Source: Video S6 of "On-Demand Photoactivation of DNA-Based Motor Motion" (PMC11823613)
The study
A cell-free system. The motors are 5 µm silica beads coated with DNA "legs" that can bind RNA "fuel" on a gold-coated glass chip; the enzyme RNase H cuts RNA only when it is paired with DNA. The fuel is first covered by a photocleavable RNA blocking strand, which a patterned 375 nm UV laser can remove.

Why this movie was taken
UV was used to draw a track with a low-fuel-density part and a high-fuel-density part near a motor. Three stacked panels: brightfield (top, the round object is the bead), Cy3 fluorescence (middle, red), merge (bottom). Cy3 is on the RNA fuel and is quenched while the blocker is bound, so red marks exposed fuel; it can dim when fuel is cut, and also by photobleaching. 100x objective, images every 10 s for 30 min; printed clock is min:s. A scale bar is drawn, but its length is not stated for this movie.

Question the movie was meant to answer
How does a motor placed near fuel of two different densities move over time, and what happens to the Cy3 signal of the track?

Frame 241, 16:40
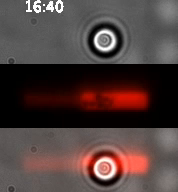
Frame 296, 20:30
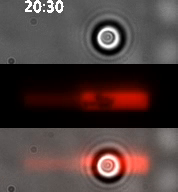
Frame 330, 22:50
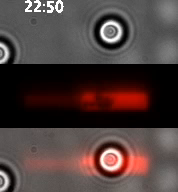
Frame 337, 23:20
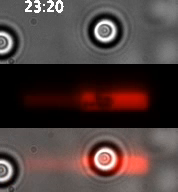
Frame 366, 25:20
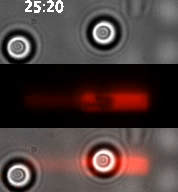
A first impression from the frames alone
The motor lingers over ground it has already burned, and that ground keeps losing Cy3. Seen: from 16:40 to 28:20 the bead's centre is mostly over the Cy3-poor patch, with intact dense fuel less than a bead width ahead. The patch darkens under the bead while the abandoned first line changes little relative to nearby fuel. Established knowledge: a burnt-bridge walker is expected to be biased away from cut fuel. Inference: cutting is incomplete on each pass, so leftover RNA still tethers the bead and weakens its forward bias. Nonspecific sticking is less likely because the bead later leaves, but it is not excluded.

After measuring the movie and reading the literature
Motor re-cuts part-used fuel while lingering
One DNA-coated bead spends about 12 minutes wandering over ground where it has already used part of the RNA fuel and uses up more of it, although a stay this confined is not clearly longer than chance wandering would give.

Two things the claim needs could not be tested: leg-free beads on burned patches, and graded RNase H. A third test came out against it. When the motor's own earlier steps are resampled, 11-27% of random trajectories are as confined as its stay. So the lingering, in this single motor, is not clearly more than chance.

What is seen is real. After correcting ~0.6 µm of drift and dividing out bleaching, the contact point from 16:40 to 28:20 lies on ground with a median of half the intact Cy3, with intact fuel about 1 µm away. The bead is not stuck: it travels 11.7 µm, in smaller and less persistent steps than before. Ground it had crossed and then revisited for at least a minute drops from 0.60 to 0.40, against 0.59 to 0.56 on the abandoned first line. Signal does not return when the bead leaves, and one passing bead cast no reversible shadow. The interval is two dwells; in each the loss levels off, and in the first the bead stays 1.5-2 min longer.

Incomplete cutting per pass is the better account of the darkening, but not by much. A finite-rate model beats complete cutting at first contact (RMSE 0.048 against 0.056), yet neither reaches the noise and blur mixes neighbouring strips. In S3, 5 of 11 slow motors on part-used ground lose more signal and none gain; the other 6 show no clear change, and 0 of 2 lose on the darkest ground. S7a had no ground below 0.7. Stays of 5 min or more on ground below 0.7 occurred in 5 of 39 S3 motors and 0 of 19 in S7a.

That leftover RNA tethers the bead and weakens its forward bias is untested. No fuel-gradient bias was resolved early or late. Chance, trapping in a fuel minimum, or weak product or nonspecific contacts would serve as well.

The source says of this experiment that motors U-turn, roll over the tracks and stall in local minima of fuel density, and that a back-and-forth motor depletes more Cy3 than single-pass ones; Fig. S6b ends at 900 s, before this dwell. The nearest paper I opened, PMC10891099, reports dwells on previously visited ground, entrapment of DNA motors there and partial cleavage; PMC9228586 models stalled hubs that keep burning. What is left is a fluorescence time course for one motor: real, ordinary and of low novelty.

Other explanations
(1) Complete cutting at first contact, with neighbouring strips merging by blur: ~30% as the main account of the darkening; certainly contributes. For: fitted radius 1.3 px (~0.2 µm) is close to the paper's ~300 nm footprint, R2 0.92; 6 of 11 S3 motors show no clear extra loss. Against: worse fit; its single-blur form predicts 0.56 in the upper patch where 0.46 is seen.
(2) Bleaching or optical shadow: ~4%. Against: loss is bead-centred after normalisation, does not recover, no dip under one passing bead. Bead-focused local bleaching is not strictly excluded.
(3) Drift or misregistration: ~2%; corrected in S6. In S3 the loss is smaller but present at other offsets.
(4) For the lingering only: chance wandering of a weakly persistent walker. Cannot be rejected; ~35%.
(5) For the lingering only: trapping in a local fuel minimum, or weak leg-product/nonspecific contacts; ~35%. For: the bead stays after Cy3 levels off. Against firm sticking: it keeps moving and leaves.

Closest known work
Nearest opened: PMC10891099 (Lawnmower protease motor; passages). Same: dwells overlapping previously visited regions; cites entrapment of highly polyvalent DNA motors in previously visited, product-rich regions; says the motor "appears to cleave only part of the lawn"; names slow cleavage of many bonds under the footprint as a second cause. Differs: protease on peptide, partial cleavage inferred from displacements and not from a fuel image.
PMC9228586 (model; passages). Same: unburnt substrate left behind; an effectively stalled hub keeps burning. Differs: theory only.
PMC11823613 (source; opened): qualitative statements above.
Yehl 2015/16 (original RNase H rolling motor): not in the open collection, known only as cited by PMC10891099.
Left as new: only the fluorescence time course of re-cutting under a revisiting motor, n=1 in S6 with 5 of 11 in S3.

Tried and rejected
Dwell as significantly long: not supported by resampling; own earlier windows that do not overlap the dwell had Rg 0.97-1.03 µm, only three and mutually overlapping. Fuel-gradient bias: unresolved in both phases. Shadow, global bleaching and drift as causes: rejected. Mobility versus residual fuel in S3: confounded by unbound beads and linking errors on fresh fuel, not used; the per-motor counts therefore use slow points only. My earlier S3 pooled means (0.038 and 0.014 per 60 s at 0.6-0.7 and 0.5-0.6) are replaced by per-motor counts, which are weaker.

